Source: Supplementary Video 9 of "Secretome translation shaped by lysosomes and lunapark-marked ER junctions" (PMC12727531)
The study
The authors use live imaging of cultured human cells to study where on the ER messenger RNAs for secreted and membrane proteins are translated, and whether lunapark (LNPK), an ER membrane protein thought to form or stabilise ER junctions, and lysosomes play a part.

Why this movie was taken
It is the LNPK-knockout half of an optogenetic assay; a companion movie shows control cells. These U-2 OS cells lack LNPK and express two halves of a light-inducible pair: iLID-Halo-LAMP1 on lysosomes (magenta) and sspB-mCherry-Sec61β on the ER (green). Blue light (488 nm) makes iLID bind sspB, which is designed to draw the two organelles together. Where the two colours overlap, the merge looks pale or white. Single merged panel; 488 nm activation was performed at t = 0. The printed clock runs from 0 to 194 s over 100 frames, about 2 s apart. Scale bar 1 µm.

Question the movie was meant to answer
In cells without LNPK, does the position of the ER relative to lysosomes change after blue-light activation, and if so how and how fast?

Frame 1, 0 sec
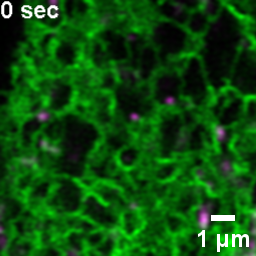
The endoplasmic reticulum (ER) is one continuous membrane of sheets and tubules joined at junctions, and lysosomes normally move through its gaps while keeping close contacts with it. LNPK is thought to form or stabilise those junctions; in other work, its loss leaves fewer three-way junctions and a more sheet-like ER. Here sspB on Sec61β coats the ER and iLID on LAMP1 faces the cytosol on lysosomes. Blue light uncages iLID's binding peptide within seconds, so wherever the two membranes meet they should stick and the contact should spread. The test is whether an ER without LNPK can still be drawn onto lysosomes.

At activation, the ER is mostly dense, sheet-like or finely meshed membrane perforated by rounded gaps, with long thin tubules enclosing large open spaces only in one sparser region. Lysosomes are a few compact LAMP1 spots, mostly below half a micrometre. Several sit at the rim of an ER gap with little overlap, while others already share signal with the ER, as expected from ordinary proximity, since light microscopy cannot separate touching from merely near. No lysosome is clearly wrapped: the one complete ER ring surrounds a body with almost no LAMP1. This is the baseline, with recruitment barely begun if at all.

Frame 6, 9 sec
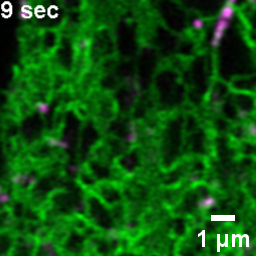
The lysosomes keep moving, and at least one group now travels attached to the ER, while the first signs of recruitment appear at many small contacts. An elongated LAMP1 body, or a tight file of several, crosses the sparse region within about 4 s, at roughly 0.9 µm/s if it is the same one throughout. That speed suggests microtubule motors. Sec61β membrane already overlaps its rear at 7 s, and by 9 s an ER tubule trails from it to a junction behind, so the lysosome is probably pulling membrane along, although ER tubules also ride on lysosomes without optogenetic linkage (PMC8302662).

A lysosome in the dense ER moves only about half a micrometre and becomes paler by 5–7 s. Taken over the whole field, Sec61β signal on LAMP1 spots rises from 1.0–1.2 times its surroundings at 0–1 s to about 1.3–1.5 times by 5–9 s. That is the timescale of iLID, which in other work is half recruited in about 5 s (PMC10393062), though few lysosomes contribute and more come into focus meanwhile. Each contact is still small, and no lysosome has an ER coat. The bulk ER stays sheet-like and finely meshed, and a thin tubule now divides one large gap, so ordinary remodelling continues without LNPK.

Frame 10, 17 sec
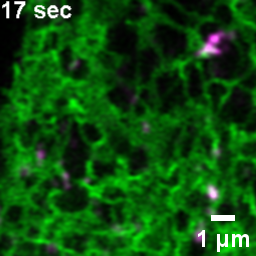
The fast lysosome run has ended, and its lysosomes now form a compact cluster touching the ER, the clearest candidate so far for light-driven contact. The elongated LAMP1 body breaks up by 11 s, leaving one spot near the end of the ER tubule it had trailed. That favours a file of several lysosomes, although fission is possible. The remainder bunches with a neighbouring spot and drifts back toward the denser ER. Sec61β membrane already lies among its members at 11 s, as it did during the run; it thins at 13–15 s, then concentrates on the ER-facing side by 17 s while the far side remains nearly pure LAMP1. The group therefore rebuilds a contact it had while travelling. iLID–sspB could do this, but a lysosome simply running into ER would look similar.

The straight trailing tubule is lost and the nearby tubules rearrange into small loops, so junctions still form without LNPK. A lysosome in the dense ER stays pale and moves only about 0.4 µm. Most others remain small and unwrapped, and the bulk ER has not shifted toward them, although small overlaps keep becoming more common across the field.

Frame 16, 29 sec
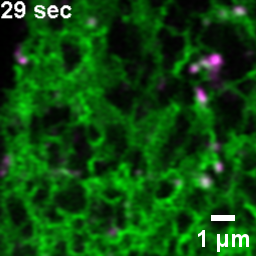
Recruitment has become measurable across the field, although each contact remains partial. Over 15–29 s, Sec61β signal on LAMP1 spots averages about 1.7 times its surroundings, against about 1.2 in the first 3 s, and it still reaches about 1.5 without the large sparse-region cluster. So many lysosomes have gained a little ER, as iLID–sspB binding should produce, while the bulk ER keeps remodelling without moving toward them.

The strongest contact has held for 12 s, which favours real tethering over a chance collision. In the sparse region the clustered lysosomes rearrange, and by 29 s they have opened into an arc with a strip of Sec61β membrane bridging a small lysosome and the bright one, whose far side is still nearly pure LAMP1. The neighbouring tubules have meanwhile withdrawn or rewired, one ending blindly by 27 s, so this patch stays with the lysosomes while its surroundings change. Native contacts could help hold it.

A second lysosome seems to leave the dense ER along an ER strand after 25 s, covering about 2 µm between 27 and 29 s if it is one body, again a motor-like speed. At 29 s ER reaches only its rear, so any tether has not stopped transport.

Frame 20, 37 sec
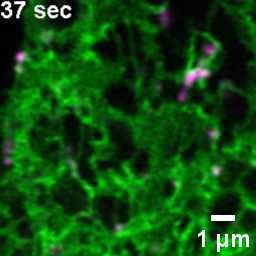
The sparse-region lysosome cluster is now both gaining and losing members while its ER contact spreads, which strengthens the case for light-driven binding at this site. By 31 s the lysosome that had left the dense ER has probably joined it, about 1 µm away. By 33 s strips of Sec61β interleave with LAMP1, and by 37 s most of the cluster overlaps strong ER signal, though some edges still show mostly LAMP1.

Tethering does not immobilise the group. One lysosome leaves along an ER tubule at roughly 0.3–0.4 µm/s, with ER at its rear at 35 s, while a thin LAMP1 extension reaches toward the dense ER. By 37 s ER tubules form a closed loop on the cluster, with a lysosome beside its outer bend. Motor pulling on attached membrane could shape this loop, which again shows that tubules can connect without LNPK.

Elsewhere one lysosome in the dense ER turns paler, but the neighbouring sheet persists and the bulk ER does not collect around lysosomes. The response is many small gains in contact rather than a movement of the network.

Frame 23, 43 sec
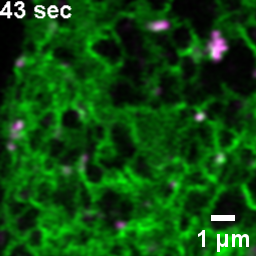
The largest lysosome cluster pulls away from much of its ER but does not lose it all, so the contact built up by 37 s is neither a stable coat nor fully broken. The lysosomes draw out into a file and move away from the dense ER at about 0.5 µm/s until 41 s, with ER tubules alongside at 39 s, then bunch again and recoil slightly. That pattern fits motor-driven transport with changing forces on attached membrane. Sec61β signal over the cluster falls by about a third between 37 and 41 s, while the ER loop opens and leaves one tubule behind. By 43 s the cluster sits largely in open space with a gap to the nearest ER junction, yet Sec61β on it is partly regained and about three times that around it. Its pale lower edge is therefore probably ER membrane carried along.

Two smaller lysosomes show more convincing contact. One slides about 1 µm along the edge of the ER sheet, staying pale, and ends at a branching tubule. The other, probably the one that left the cluster, halts against the upper ER by 39 s with strong Sec61β overlap. The bulk ER still does not gather around lysosomes.

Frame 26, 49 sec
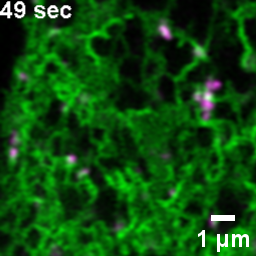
The lysosome cluster reverses and rejoins the ER, and the contact looks more durable than it did at 43 s. By 45 s Sec61β membrane lies along its ER-facing side and between its LAMP1 bodies, and it stays among them as the cluster moves back toward the dense ER at about 0.5 µm/s. The ER it kept in open space may have helped this return, held by iLID–sspB, although motors could reverse without it and ER passing above or below would look similar.

The small pale lysosome at the sheet edge moves out to meet the cluster. An ER strand joins the two by 47 s, and by 49 s it has apparently merged into the group. ER tubules now reach the cluster's core and base, but several lysosomes still show mostly LAMP1.

Where the cluster had been, tubules straighten and meet at a pale node, perhaps a dim lysosome at a junction, so tubules still connect without LNPK. The lysosome halted against the upper ER has barely moved. The neighbouring sheet persists, so recruitment stays at individual contacts and the sheet is not drawn in.

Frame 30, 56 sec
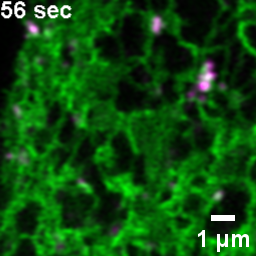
The lysosome cluster pulls away from the dense ER again but keeps ER membrane among its members, so its contact now looks durable, though still partial. It bunches by 52 s, then draws into a file, moving about 1 µm in 7 s, slower than the earlier motor-like runs. Probably motors are pulling against attached ER, though opposing motors alone could slow it. Sec61β overlap persists along the core at 56 s, while the leading end and two small, dim bodies at the base remain mostly LAMP1.

The pale node was indeed a lysosome at an ER junction: its LAMP1 signal stands out at 50 s, dims into ER at 52 s and is gone by 54 s. Tubules still meet nearby at 56 s, so a connection outlasts the lysosome without LNPK.

The steadiest contact is elsewhere: the lysosome against the upper ER has stayed within about half a micrometre since 39 s, with Sec61β on it at least twice that around it. In the dense ER, one elongated lysosome remains aligned with an ER strand, while another by the sparse region stays largely uncoated. The neighbouring sheet persists.

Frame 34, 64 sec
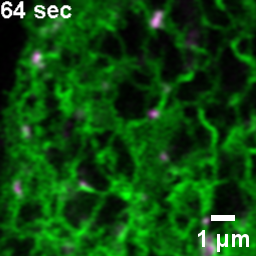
The lysosome cluster comes apart, so ER contact has not been enough to hold its members together. It bunches at 58 s, splits by 60 s and becomes a dim file along an ER tubule by 62 s. By 64 s a short, thick piece of ER remains there with almost no LAMP1. This corrects my last note: the contact was not durable for the group. Motors probably pulled the members apart, though some may simply have left the focal plane.

The best evidence for linkage is now the lysosome against the upper ER, which has stayed within about half a micrometre for 25 s while Sec61β on it remains two to three times that around it. That favours a lasting tether, from iLID–sspB or from native contacts. A second lysosome reaches the ER sheet edge, probably from the cluster's base: it moves about 0.7 µm between 62 and 64 s, and the ER tubule ending on it lengthens. Tethering would do this, but lysosomes pull tubules without it too.

Nearby ER straightens into a long tubule, while an elongated lysosome in the dense ER keeps its strand. Other lysosomes arrive near the lower-density margin, but the bulk ER still has not gathered around them.

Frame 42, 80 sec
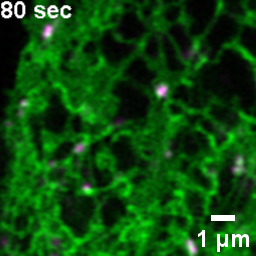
The clearest ER–lysosome contact is now on a small group of lysosomes that enters an ER gap from the denser margin. At 66 s they are mostly LAMP1. By 70 s Sec61β overlaps one end, and the pair left in the gap stays patchily pale as it moves, covering about 1.4 µm between 78 and 80 s. Because little ER surrounds them, these lysosomes probably carry attached membrane, as iLID–sspB binding should produce, though native contacts could contribute.

A second contact persists on the elongated lysosome in the dense ER, which still caps its tubule. The sheet-edge lysosome weakens my last note: it slides about 1 µm along the edge by 66 s, a similar body is back just off the edge at 68 s, and it is gone by 70 s without a tubule in tow.

The lysosome held against the upper ER stays to 68 s, about 30 s in all, then is gone by 70 s, when a similar bright one appears about 2 µm away. If it is the same, it left at a motor-like 1 µm/s. It reaches the sheet edge by 78 s and recoils by 80 s, so even a long contact yields to transport. Near the gap, a long tubule buckles and meets a narrowed sheet arm, making a new junction without LNPK. The bulk ER remains spread out.

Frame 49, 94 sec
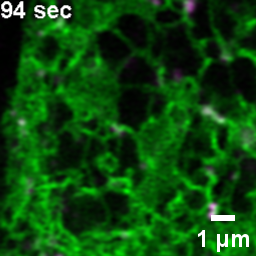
The lysosome group in the ER gap now gives the best evidence for light-driven linkage, because it carries its ER contact while travelling. The group advances about 2.4 µm in 14 s. Its leading tip is LAMP1-rich and Sec61β overlaps its rear until 92 s, and by 94 s the overlap runs along most of a rod about 1 µm long. iLID–sspB contact has probably spread along it, though membrane lying above or below would look similar.

A second lysosome reaches the tubule between two ER sheets by 84 s and stays near that junction, turning paler by 90 s, which suggests capture. The bright sheet-edge lysosome leaves at about 0.5 µm/s and stays strong in LAMP1, but Sec61β on it remains at least twice that around it, so it too probably takes some membrane along.

Other contacts fail. The elongated lysosome in the dense ER disappears after 82 s, leaving its tubule behind, so that contact was not lasting.

The central ER sheet becomes broader and smoother without lysosomes gathering there, so this change does not look like recruitment.

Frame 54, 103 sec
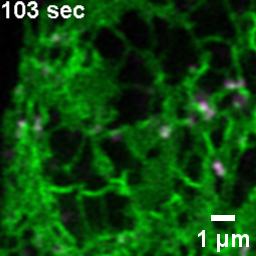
The travelling rod of lysosomes halts and becomes a gathering point, which looks more like stable attachment than anything earlier here. It shifts by only about half a micrometre over 9 s with ER tubules at its ends. Overlap along it is not a settled coat, though: LAMP1 dominates its middle at 96 s, and membrane and LAMP1 lie at opposite ends at 98 s. By 103 s it is brighter, with dimmer lysosomes beside it. The bright lysosome that left the sheet edge turns back and crosses open space at 96–99 s with Sec61β on it several times that around it, so it probably carries ER membrane. It is gone from its place at 101 s, when a LAMP1 streak appears above the rod, so it has probably joined at about 1 µm/s.

Another lysosome group leaves an ER junction and ends on a tubule about 1 µm away. A third lysosome travels 1.8 µm in about 5 s, then pauses beside ER.

The lysosome I called captured stays by its tubule but loses overlap from 96 s, so it is docked at best. ER tubules keep rewiring, while the central sheet remains spread out.

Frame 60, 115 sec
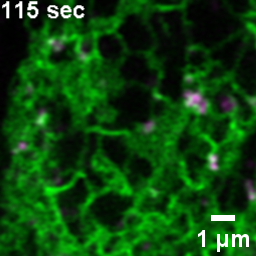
The halted rod of lysosomes gathers into a compact cluster and stays within about half a micrometre for the whole 12 s, so this site now looks like a lasting lysosome–ER association, though still not a coat. A paler lysosome beside the rod at 105 s is against it by 107 s. The members line up along an ER tubule at 109 s, then bunch by 111 s, with Sec61β patches between them while much of the edge stays mostly LAMP1.

The clearest attachment is now on a lysosome pair below. The pair turns, and its tubule bends at 109 s, kinks at 113 s, yet keeps ending on it. iLID–sspB could hold this contact, as could native tethers.

Other contacts stay weak: a large, dim lysosome remains largely uncoated despite adjacent ER, and the docked lysosome leaves by 105 s, so it was not captured.

Away from these sites, the long tubule breaks up and new junctions appear by 109 s, then small gaps merge. The central sheet gains gaps without gathering around lysosomes.

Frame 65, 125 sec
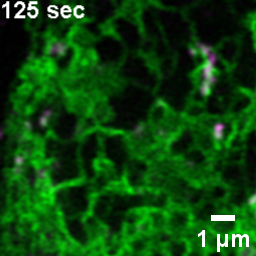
The main lysosome cluster moves off again and takes ER membrane with it, so the association was not fixed to one place, as my last note implied, but the contact travels. The cluster shifts only slightly to 119 s, its members briefly opening around a patch of Sec61β at 117 s. It then advances about 1 µm by 125 s and draws into a file roughly 2 µm long. ER strands flank it and reach back to the sheet at 123 s, and overlap runs down its core at 125 s while parts of the leading end stay mostly LAMP1. Motors probably stretch the tethered group; iLID–sspB could hold the membrane, as could native contacts.

The lysosome pair below moves about 1.3 µm. The tubule that ended on it is replaced by ER at its rear from 121 s, so contact persists but is remade.

A smaller lysosome at the sheet edge fades or leaves after 119 s. Behind the pair, sheet partly fills the gaps, without gathering around lysosomes.

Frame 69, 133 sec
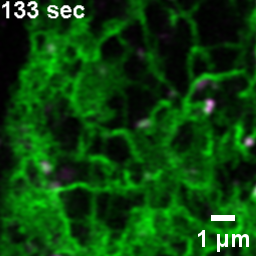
The main lysosome cluster breaks in two, so ER contact again fails to hold its members together. By 127 s a front file has separated and runs away from the dense ER at about 0.4 µm/s, with LAMP1 at its tip and Sec61β overlap mainly toward its rear. By 133 s it has left the field or the focal plane. Motors probably won over the links between lysosomes, while some iLID–sspB or native contact travelled with the file.

A bright two-part LAMP1 body stays behind, shifting less than half a micrometre. It may be the lower pair, which would have moved about 1.5 µm in 2 s, or a remnant of the cluster. ER reaches its base at 131 s and its side at 133 s without coating it. Beside it, a dim lysosome loses overlap, then lies under the bend of a newly thickened tubule.

Farther away, a short tubule from the dense ER becomes a long bridge by 133 s, so connections still form without LNPK. The bulk ER remains spread out.

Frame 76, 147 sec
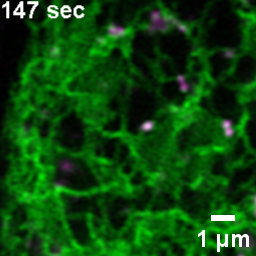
Two lysosome contacts settle at opposite edges of one ER sheet, where recent contacts mostly broke. The dim lysosome at one edge brightens by 135 s and stays within about 0.3 µm to 147 s. Sec61β on it brightens too, to more than twice that around it, so this lysosome already has ER against it; both signals dip and return together around 139–141 s, more like a focus change than release. The two-part body opens by 137 s and is compact again by 141 s, then slides along the other edge, ending about 1.2 µm from its start. Between them, Sec61β membrane largely fills a gap and reaches the two-part body by 141 s. iLID–sspB could draw the sheet to it, but ordinary sheet growth looks similar and neither lysosome is wrapped.

The thickened tubule does not keep its lysosome: it arches over it at 135 s, and both are gone by 141 s. More LAMP1 bodies appear along the upper ER margin, some overlapping ER, while a pair in a gap at 147 s is mostly LAMP1.

Near the dense ER, a large lysosome stays uncoated for 14 s despite nearby ER. The long bridge persists from a junction bearing a pale lysosome, so this connection is stable without LNPK.

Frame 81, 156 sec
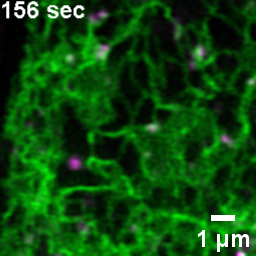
The lysosome settled at the ER sheet edge becomes a node in the network, the clearest change in contact this interval. It moves little, and the Sec61β on it stays about twice that around it, as it has since 135 s; it looks paler from 152 s mainly because its LAMP1 signal drops by nearly half, perhaps as it slips out of focus. What it gains is tubules. A tubule roughly 3 µm long lands on the sheet nearby at 152 s, by 154 s a branch ends on the lysosome, and by 156 s a second tubule reaches it from the side. iLID–sspB could stabilise these encounters, though ordinary tubule capture looks similar; either way, junctions form here without LNPK.

At the upper margin, another lysosome slides about 1 µm with ER attached and turns paler. In the sparse region, LAMP1 bodies disperse and reappear; by 156 s one group overlaps ER strongly, with LAMP1 still at its edges.

Recruitment remains selective. The large lysosome brightens, perhaps by entering focus, and a tubule reaches it at 150 s without coating it; a gap is visible at 156 s. The two-part body shifts and thins by 156 s. The long bridge outlasts its pale lysosome, so that lysosome was not needed to maintain it.

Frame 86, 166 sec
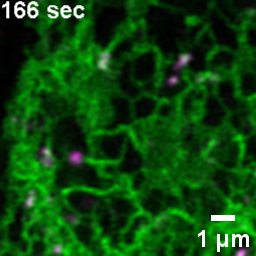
The sheet-edge lysosome leaves the node I described after more than 20 s of contact with the ER, so even its long contact was not permanent. Its LAMP1 signal is already dim at 158 s, when it has slid about half a micrometre; it is only a faint spot farther along at 160 s and is lost by 162 s, so it may have left the focal plane. The ER tubule beside it still joins the sheet at 166 s, so that junction does not need the lysosome.

The large lysosome gains the contact it long lacked. It moves little, and a tubule ends on it from about 162 s and straightens by 166 s, but LAMP1 still dominates, so this is end-on attachment without wrapping. iLID–sspB could hold it, as could native tethers.

ER overlap again fails to stop transport. A pale lysosome group leaves the upper margin and, if it is the same one, crosses about 5 µm of dense ER in 8 s, at a motor-like speed, while a neighbour stays at an ER tubule's base.

In the sparse region, lysosomes keep shuttling along ER strands while tubules rewire into closed polygons, so three-way junctions form without LNPK.

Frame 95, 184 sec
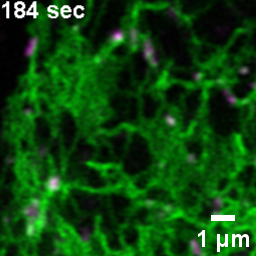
Lysosomes keep exchanging partners, but one of them now visibly gains ER. The large lysosome breaks the end-on attachment I described: by 168 s it has jumped about 1.3 µm away while its ER tubule stays behind, blind-ended through 184 s, so any iLID–sspB link there was too weak to tow membrane. A similar bright lysosome, probably the same one, then runs to the dense ER margin by 172 s. Sec61β on it roughly doubles between 168 and 174 s, when it is strongly pale. From 176 s it stays within about 0.4 µm near the end of a long tubule, and at 184 s it is still pale with ER around its base. This could be light-driven capture or ordinary docking in dense ER, but it is the clearest uptake of membrane by a lysosome that had stayed uncoated for half a minute.

In the sparse region, a lysosome turns pale at the sheet edge by 178 s. A file descends onto it by 180 s, at about 0.6 µm/s, then probably withdraws, leaving it there. At the cell margin, another LAMP1 body sits at an ER strand's tip from 172 s, mostly uncoated. The bulk ER still does not gather around lysosomes.

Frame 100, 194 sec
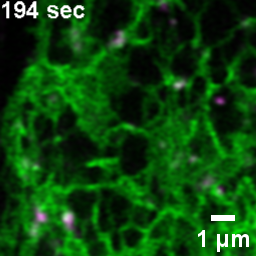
The ER fails to hold the large lysosome, but the lysosome seems to keep some of the ER. It leaves the long tubule's end by 186 s, runs about 1.8 µm to 188 s, then reverses, and by 194 s a similar body lies about 1.3 µm beyond that tubule. Such shuttling at roughly 0.3–1 µm/s suggests opposing microtubule motors. At 190–192 s Sec61β on it is still more than twice that around it, on one side, and nearly double what it showed before reaching the dense ER, so it probably carries attached membrane, though motion between channel exposures could shift the two signals. The long tubule joins the dense ER margin after the lysosome leaves, while the shorter one it abandoned at 168 s stays blind-ended.

Two other contacts hold. A lysosome at the upper ER margin moves only about 0.3 µm, turns paler from 190 s and sits where ER strands meet it. Another stays near a sheet corner from 188 s and is pale by 192 s. iLID–sspB or native tethers could explain both. The cell-margin lysosome is gone by 186 s, and one in a gap remains uncoated.

Over 194 s without LNPK, lysosomes gained ER within seconds and kept a modest excess on average, while individual contacts were partial and often broke. The bulk ER never gathered onto them.

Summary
The ER and lysosomes share the cytoplasm as moving partners: a continuous membrane network remodels while lysosomes shuttle through it, probably on microtubule motors, and touch it. Blue light should add iLID–sspB adhesion at those contacts. At 0 s, without LNPK, the ER was mostly sheet or fine mesh, with small lysosomes largely uncoated. Over the next 15–30 s, Sec61β at LAMP1 spots rose across the field, then stayed raised to 194 s. Individual contacts were less steady. A lysosome run trailed an ER tubule by 9 s and formed a cluster whose overlap spread by 37 s, partly receded by 41 s and recovered, before the cluster came apart by 60–64 s. One lysosome stayed against the upper ER from 39 to 68 s, and probably the same one still carried Sec61β across open space at 96–99 s. A second group carried ER across a gap (80–94 s), lingered (103–115 s), then split by 127–133 s. A sheet-edge lysosome kept contact from 135 to 158 s. A large lysosome stayed uncoated to 166 s, gained ER at the dense margin by 174 s and still showed it at 192 s after leaving. Tubules kept rewiring into new junctions throughout.

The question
Yes, modestly. Sec61β on LAMP1 spots went from about 1.2 times its surroundings (0–3 s) to about 1.4 (5–13 s) and 1.7 (15–29 s), then held at 1.5–1.7; the rise remains, to about 1.5, without the brightest cluster. The correlation between the two signals rose from 0.07 to about 0.24 by 30 s, with chance near zero. So lysosomes gained ER within seconds, close to iLID's half-time of about 5 s in other work (PMC10393062), but as partial contacts, not as a movement of the bulk ER; compare 0, 37, 94 and 174 s. Lysosomes entering focus, native contacts and the lack of pre-activation frames limit this. iLID can release with a half-time near 20 s in the dark (PMC10393062), yet the average did not fall, so light may have been repeated or multivalent binding held.

In the control movie, larger lysosomes already have Sec61β rims at 0 s and the correlation stays at about 0.4–0.5 from the start, with larger, rounder coats. Coverage is therefore lower without LNPK in this pair of cells, but the starts differ, lysosome size and ER density differ, and there is one cell each. The pair does not show that LNPK is needed for recruitment.

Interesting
1. Junctions outlast lysosomes. Tubules stayed connected after lysosomes disappeared or left (52–56 s, 156–166 s). Lysosomes may help tubules meet, while membrane fusion maintains the connection. In other U-2 OS cells too, lunapark loss lowers junction number without abolishing junctions (PMC5021524). I am confident about persistence, not about lysosomes causing it. Tracking junction lifetimes with and without lysosomes, in knockout and LNPK-rescued cells, would test this.

2. The central ER became broader and smoother by 94–98 s, then gained gaps by 115 s, without lysosomes gathering there. This could be sheet–mesh conversion, but dense tubules or a focus change could look like sheet; confidence is moderate. Super-resolution volume imaging, with and without blue light, would help.

3. Lysosomes repeatedly bunched, drew into files and split, with ER between members (31–64 s, 103–133 s). ER may bridge them until motors pull them apart. The behaviour is clear; the mechanism is a guess. A binding-dead sspB would test bridging, and nocodazole or kinesin and dynein inhibition would test motor pulling.

